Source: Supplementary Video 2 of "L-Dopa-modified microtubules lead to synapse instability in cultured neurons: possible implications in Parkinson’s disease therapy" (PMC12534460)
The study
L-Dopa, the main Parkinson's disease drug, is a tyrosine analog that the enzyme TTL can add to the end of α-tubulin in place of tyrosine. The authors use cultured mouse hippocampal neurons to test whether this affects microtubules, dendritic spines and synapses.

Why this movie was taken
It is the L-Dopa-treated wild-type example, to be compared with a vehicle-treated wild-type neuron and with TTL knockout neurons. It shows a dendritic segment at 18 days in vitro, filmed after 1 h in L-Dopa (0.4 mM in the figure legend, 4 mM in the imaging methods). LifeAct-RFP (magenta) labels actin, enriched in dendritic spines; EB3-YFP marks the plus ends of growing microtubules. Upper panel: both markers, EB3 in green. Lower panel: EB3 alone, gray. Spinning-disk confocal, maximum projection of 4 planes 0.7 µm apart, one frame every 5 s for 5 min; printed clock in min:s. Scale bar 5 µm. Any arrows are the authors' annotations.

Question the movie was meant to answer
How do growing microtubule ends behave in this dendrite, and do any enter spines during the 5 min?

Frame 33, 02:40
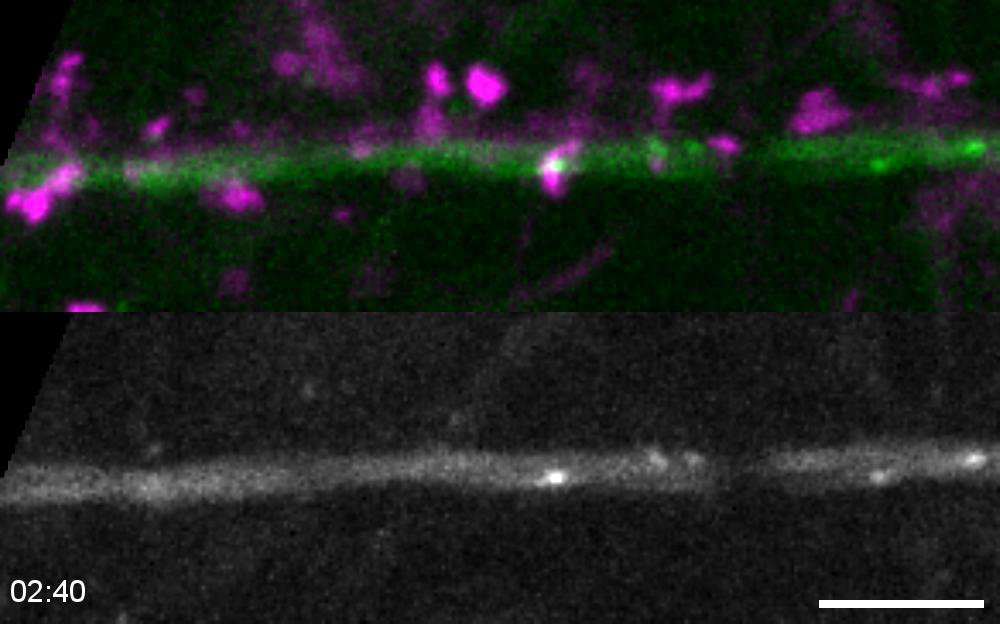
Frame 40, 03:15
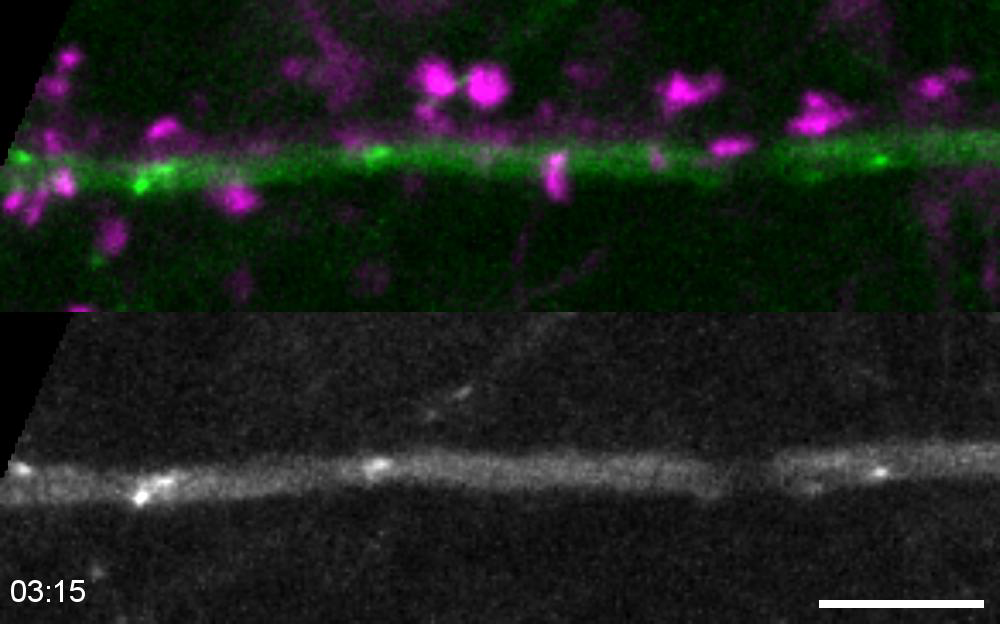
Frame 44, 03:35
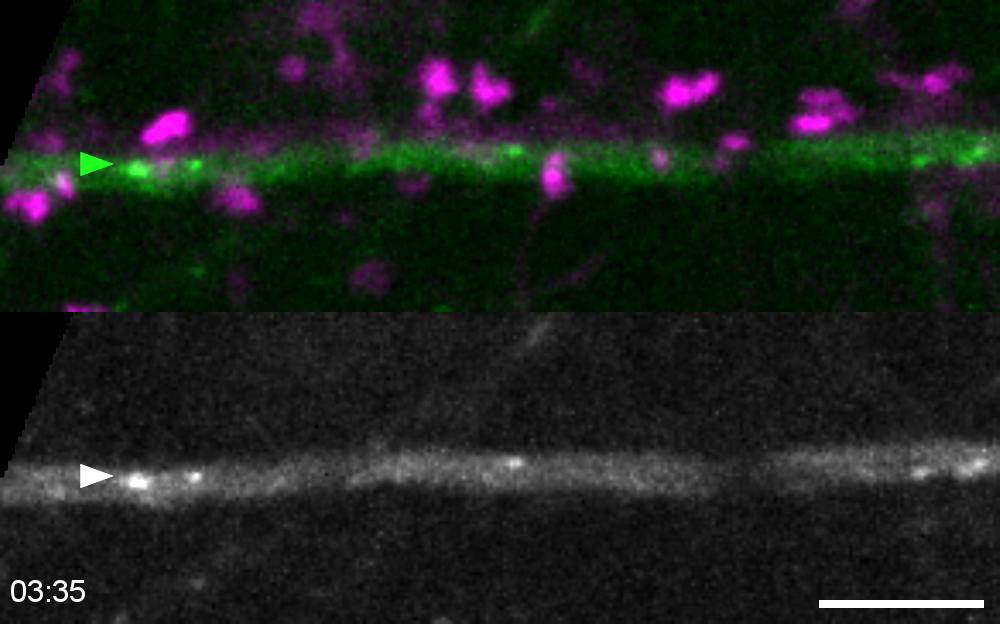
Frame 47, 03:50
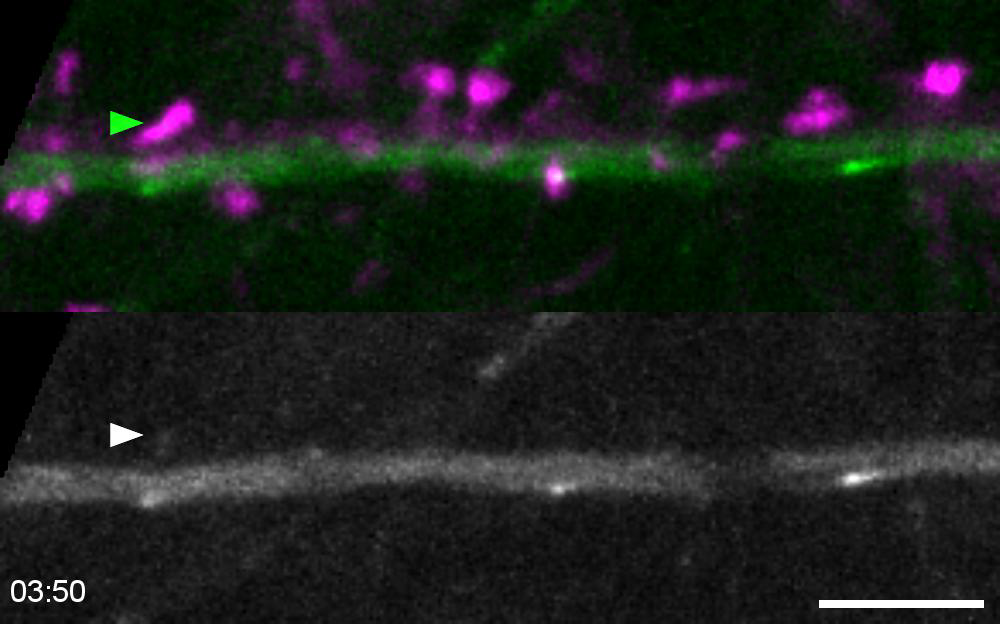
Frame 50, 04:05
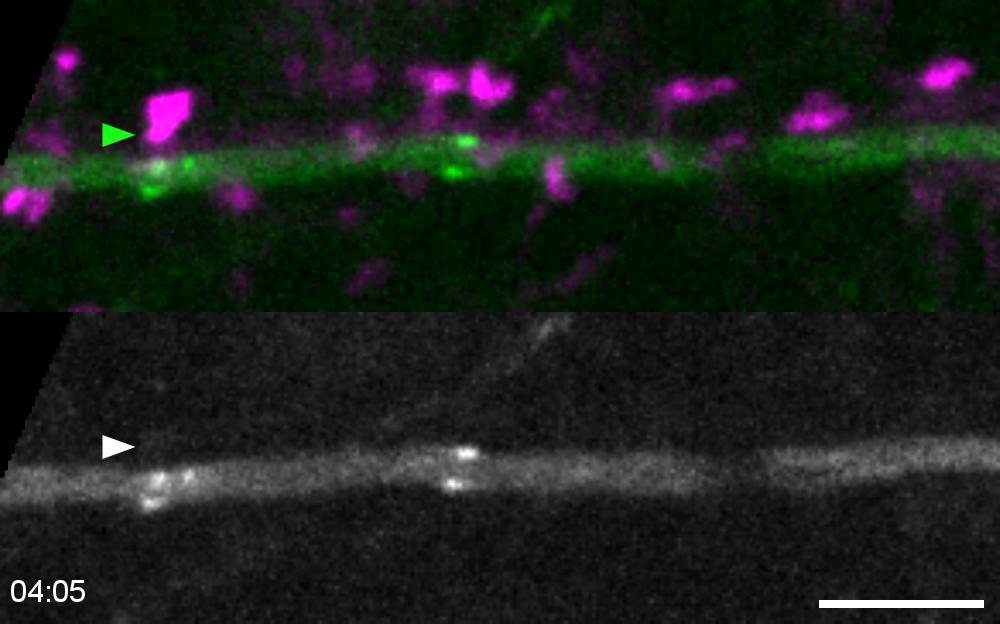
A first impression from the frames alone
One spine takes every convincing microtubule entry, in a rapid series. Seen: EB3 reaches this head at 03:40-03:50, a streak fills its neck at 04:40, and another end lies in the neck at 05:00. Fainter EB3 probably visited around 02:25-02:50. Other spines have ends passing their bases for the whole 5 min with no resolved entry. Established: entries in unstimulated cultured spines are rare and brief, and synaptic activity or actin remodelling at the spine base can favour them. Inference: this spine or its base is in a temporarily permissive state, so entries may come in bursts rather than as independent rare events. If so, 5 min counts per dendrite are over-dispersed, which matters for any drug comparison. One dendrite cannot attribute this to L-Dopa.

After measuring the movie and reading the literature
One spine was entered repeatedly by growing microtubules
In this five-minute film of one dendrite, one small spine received four separate visits from growing microtubule tips, while no other spine that could be clearly separated from the shaft showed a convincing visit.

Four of four resolved microtubule visits in this film went to one spine, in one dendrite. The test that would show true bursting, visits per spine over many spines with tracked comet traffic, was not run and cannot be run on these films.

What is seen. The spine sits on the upper side near the left. For frames 1-29 no EB3 enters its neck or head, though a comet touches its base in frame 23 without entering. A faint end then enters in frames 30-35, and clearer ones in 45-47, 57-58 and 60-61, the last cut off by the film's end. Peaks reach 8-31 robust standard deviations, move base to tip and are separated by empty frames. The authors' arrows span frames 44-58; the first and last visits are unmarked.

'Every entry' holds only for spines that can be separated. Two spines overlap the shaft, and two spots in frames 7-8 elsewhere are ambiguous.

Is it more than chance? With 8-16 equal spines, three visits in one spine has chance 0.004-0.016. Weighting bases by comet detections gives about 0.016, or 0.025 with second-half traffic. The spine was chosen after looking. A favoured spine is likely; a temporary state is weaker. All four visits in the second half has chance 0.07. Traffic changed too: detections stayed level at this base while eight of nine others fell, and rose from 5 to 21 on the spine side. Actin rose several-fold after the first visit, but the first visit came when actin was low, and none was resolved at the actin peak. Local focus change is not excluded. Cause is untested.

Other films. One spine in the knockout vehicle film clearly repeats and one in knockout plus L-Dopa possibly does. The wild-type vehicle film was not resolved, so no drug comparison is possible.

Source and literature. Fig. 4 and Methods score a spine as invaded or not in 5 min; I found no visits per spine. The nearest opened paper, PMC3214068, reports mean rates of 0.44-0.76 per spine per hour and enlargement after entry; PMC5411814 notes that microtubules and cargo target many of the same spines. Preferred spines are therefore a known idea. What remains new is one clear rapid series, and the reminder that yes/no scoring hides repeats.

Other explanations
(1) Comet traffic: detections within 1 µm of the target base stayed level (42 then 46) while 8 of 9 other bases fell (1 rose, 20 to 36); detections on the spine side of the shaft rose from 5 to 21. Caveats: fixed dividing line, 2 px drift, detections are not tracked comets. May explain much of the timing; 40%, compatible with a favoured spine. (2) Fixed spine heterogeneity without a burst: 35%. (3) Independent equal-rate entries: about 10%; published means of 0.44-0.45 invasions/spine/hour predict about 0.04 per spine in 5 min, but labels and cultures differ. (4) Comet in another neurite above or below: spots follow the spine axis and begin at the shaft; 5% for C and D, 15% for A. (5) One microtubule rescued and regrowing rather than several ends: EB3 disappears between visits; C and D are seen starting at the shaft; open for A and B. (6) Visibility: the target is dim in frames 10-24 and bright later, so earlier visits could be missed through local focus; other spines did not brighten together, which argues against whole-field refocus only.

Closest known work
Nearest: PMC3214068 (Merriam 2011; opened by keyword passages): 0.44 rising to 0.76 invasions/spine/hour after synaptic NMDA receptor activation, and individual invasions associated with rapid spine enlargement. Same: entry linked with enlargement. Differs: means over spines; no within-spine interval statistics in the passages read. PMC5411814 (McVicker 2016; opened): microtubules, motor/cargo and mitochondria target many of the same spines, suggested to be active ones. Same: preferred spines. Differs: no entry intervals in passages read. PMC8828051 (KIF2C 2022; opened): 0.45 invasions/spine/hour in WT, all invasions counted over 10 min. Differs: averages per neuron. Not opened, abstracts only: PMC8875759, PMC5732248, PMC6669925. Work on spine-base actin guiding entry is recalled from memory and was not found. Left as new: one clear example of four entries in about 2.6 min in one spine.

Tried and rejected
Noise, duplicate frames, bleaching, drift and the arrow graphic as sources of the counted spots. Most off-shaft hits at x 407-500, assigned to a crossing neurite. L-Dopa as a requirement for repeats: a TTL KO vehicle film shows one. The automatic arrow finder picked up comets in Video 1 and found no arrows in Video 6 although they are visible, so it was not used there. A check was a script error.

